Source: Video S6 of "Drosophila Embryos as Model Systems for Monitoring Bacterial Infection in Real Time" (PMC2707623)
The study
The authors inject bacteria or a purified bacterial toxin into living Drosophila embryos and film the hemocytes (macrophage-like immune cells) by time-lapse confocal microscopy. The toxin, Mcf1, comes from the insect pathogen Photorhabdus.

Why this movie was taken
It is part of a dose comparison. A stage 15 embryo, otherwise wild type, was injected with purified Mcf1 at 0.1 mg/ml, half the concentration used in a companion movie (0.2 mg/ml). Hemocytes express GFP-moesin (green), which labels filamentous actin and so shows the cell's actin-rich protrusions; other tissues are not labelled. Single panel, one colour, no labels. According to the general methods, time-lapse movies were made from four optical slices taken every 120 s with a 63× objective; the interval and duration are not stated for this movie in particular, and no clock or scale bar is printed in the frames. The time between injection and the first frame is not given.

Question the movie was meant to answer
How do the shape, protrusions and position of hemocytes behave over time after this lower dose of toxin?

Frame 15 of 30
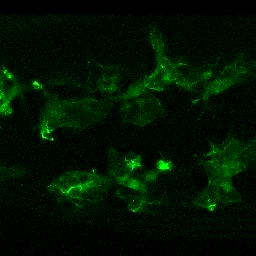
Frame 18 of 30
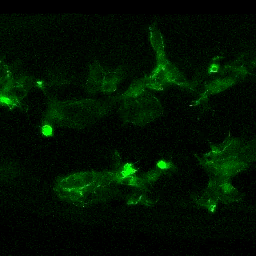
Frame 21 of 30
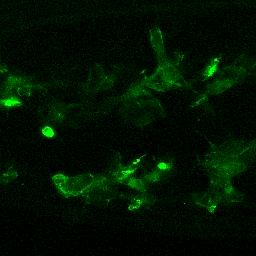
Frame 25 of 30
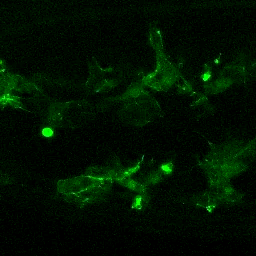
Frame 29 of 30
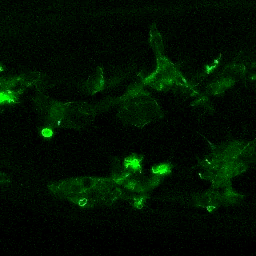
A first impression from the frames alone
Linear actin bundle lines up across a hemocyte-hemocyte contact, but the cells do not separate. Seen: the fan-bearing cell's lamella reaches its neighbour around frames 17-18. From about frame 21 to 25 a bright line in the fan-bearing cell is nearly collinear with the large lower cell's spike, and looks almost continuous in frames 23 and 25. At frame 26 the spike folds into a knot, and the fan-bearing cell's long bundles are then lost gradually. Established: colliding Drosophila embryonic hemocytes show contact inhibition, with cytoskeletal alignment between the partners, then release and repulsion. Inference: the cells may complete the coupling and release steps but fail to repel, because they remain touching or overlapping to frame 30. Toxin could block the escape step. The notes treat these as unrelated changes in two cells.

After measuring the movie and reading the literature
One bridged cell contact briefly opens, then closes
In one pair of blood cells in a low-dose Mcf1 embryo, a bright actin link across the contact dims suddenly, a small notch opens and then refills, and neither cell moves away; whether this is a collision response, chance ruffling or a shift in focus cannot be told.

The tests that would decide this cannot be run: depth, tension and repeated collisions with controls. What follows is one event in one pair.

Migrating embryonic hemocytes repel on collision: lamellae overlap, an actin fibre links them, both retract and the cells leave (PMC4398973). The first reader proposed that a toxin-treated pair aligns and releases but cannot part.

The left cell's lamella does fill the space beside its neighbour around frames 16-18, though a faint link was present from frame 1. A bright bridge follows in frames 23-25. The alignment is rough: 15 degrees apart in frame 23, but a 40-49 degree bend for the line reaching the contact in frames 24-25, and similar angles before lamella contact.

The reader missed that the contact partly opens. At frame 26 the gap band falls from 53 to 29, the edge retreats about seven pixels and the neighbour's spike starts to shorten. The notch refills by frame 30 and the left cell hardly moves.

I then tested whether that opening is special, and much of the result went against it. A weakest-link drop of at least 35% occurs in 2 of 9 paths in this movie, though the second may reflect shifting seeds, and in 1 of 5 paths in the frozen high-dose movie. There a junction darkens and returns while outlines stay fixed, as a small focus shift would do. The spike also shortens at frames 13-14 with no gap change, so only 1 of 2 shortenings coincides with opening. In favour of real motion, nothing conspicuous happens elsewhere at frame 26, and the edge and spike change shape.

I therefore put independent ruffling first (40%), a contact-inhibition-like encounter second (30%) and focus or overlap third (25%). The bridge is also later than in published collisions if the general 120 s interval applies, and such fibres were not reported with static cells.

The toxin part is untested. The authors already state that these cells ruffle but cannot migrate, which is enough to explain staying together. In the motile shibire movie one examined pair also stayed touching at least six frames. I saw no matching sequence in S4, S5 or S8, but only S4 was measured.

Figures 2, 3, 5 and 6 do not show this movie. At most, one toxin-exposed pair may show part of a known response. Worth repeating only with z-stacks, short intervals and BSA-injected controls.

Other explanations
1. Contact-inhibition-like coupling and partial recoil in cells that cannot travel, about 30%. FOR: overlap, bridge, edge pull-back and spike shortening in order, as in PMC4398973, where a linking fibre forms, lamellae retract together and the fibre deforms. AGAINST: n = 1; bent link; bridge peaks at least 5 frames after contact (about 10 min if 120 s applies), versus 105 s from contact to microtubule alignment and about 120 s more to separation; published fibres and repulsion were not seen with static-cell lamellae.
2. Focus or overlap in projection, about 25%. FOR: frozen S4 shows a junction darkening by about 40-45% and recovering with outlines fixed; no depth data. AGAINST: no conspicuous field-wide change at frame 26; edge and spike change shape.
3. Toxin blocks escape specifically, about 5%. UNTESTED. Cells did not migrate beforehand; in motile S8, one examined pair stays touching at least 6 frames, so touching is not diagnostic.

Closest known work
PMC4398973 (opened) is nearest: normal hemocyte collisions with lamella overlap, linking actin fibre, joint retraction, fibre loss, departure; zip1 and dia5 cells stay in contact longer, on average without a prominent fibre. Differs: no toxin; migrating cells. Left as new: at most one toxin-exposed pair that may show part of this sequence. PMC2707623 (opened): immobility at this dose. PMC4509518 and PMC10716152: not opened. A check found no toxin and contact-inhibition match. The 2010 Stramer paper was not retrieved.

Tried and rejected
Rejected: drift or repeated frames; first touch at 17-18; strict collinearity in frame 25; lasting touch as a toxin signature. Weakened by added tests: uniqueness of the frame-26 link drop (2 of 9 paths here, 1 of 5 in S4) and its tie to spike collapse (1 of 2). Not usable: structure-tensor route angles (noisy) and largest-ridge angles in branching frames 21-22 and the lower set of 24. Could not be run: depth, tension, microtubules, BSA collision statistics.

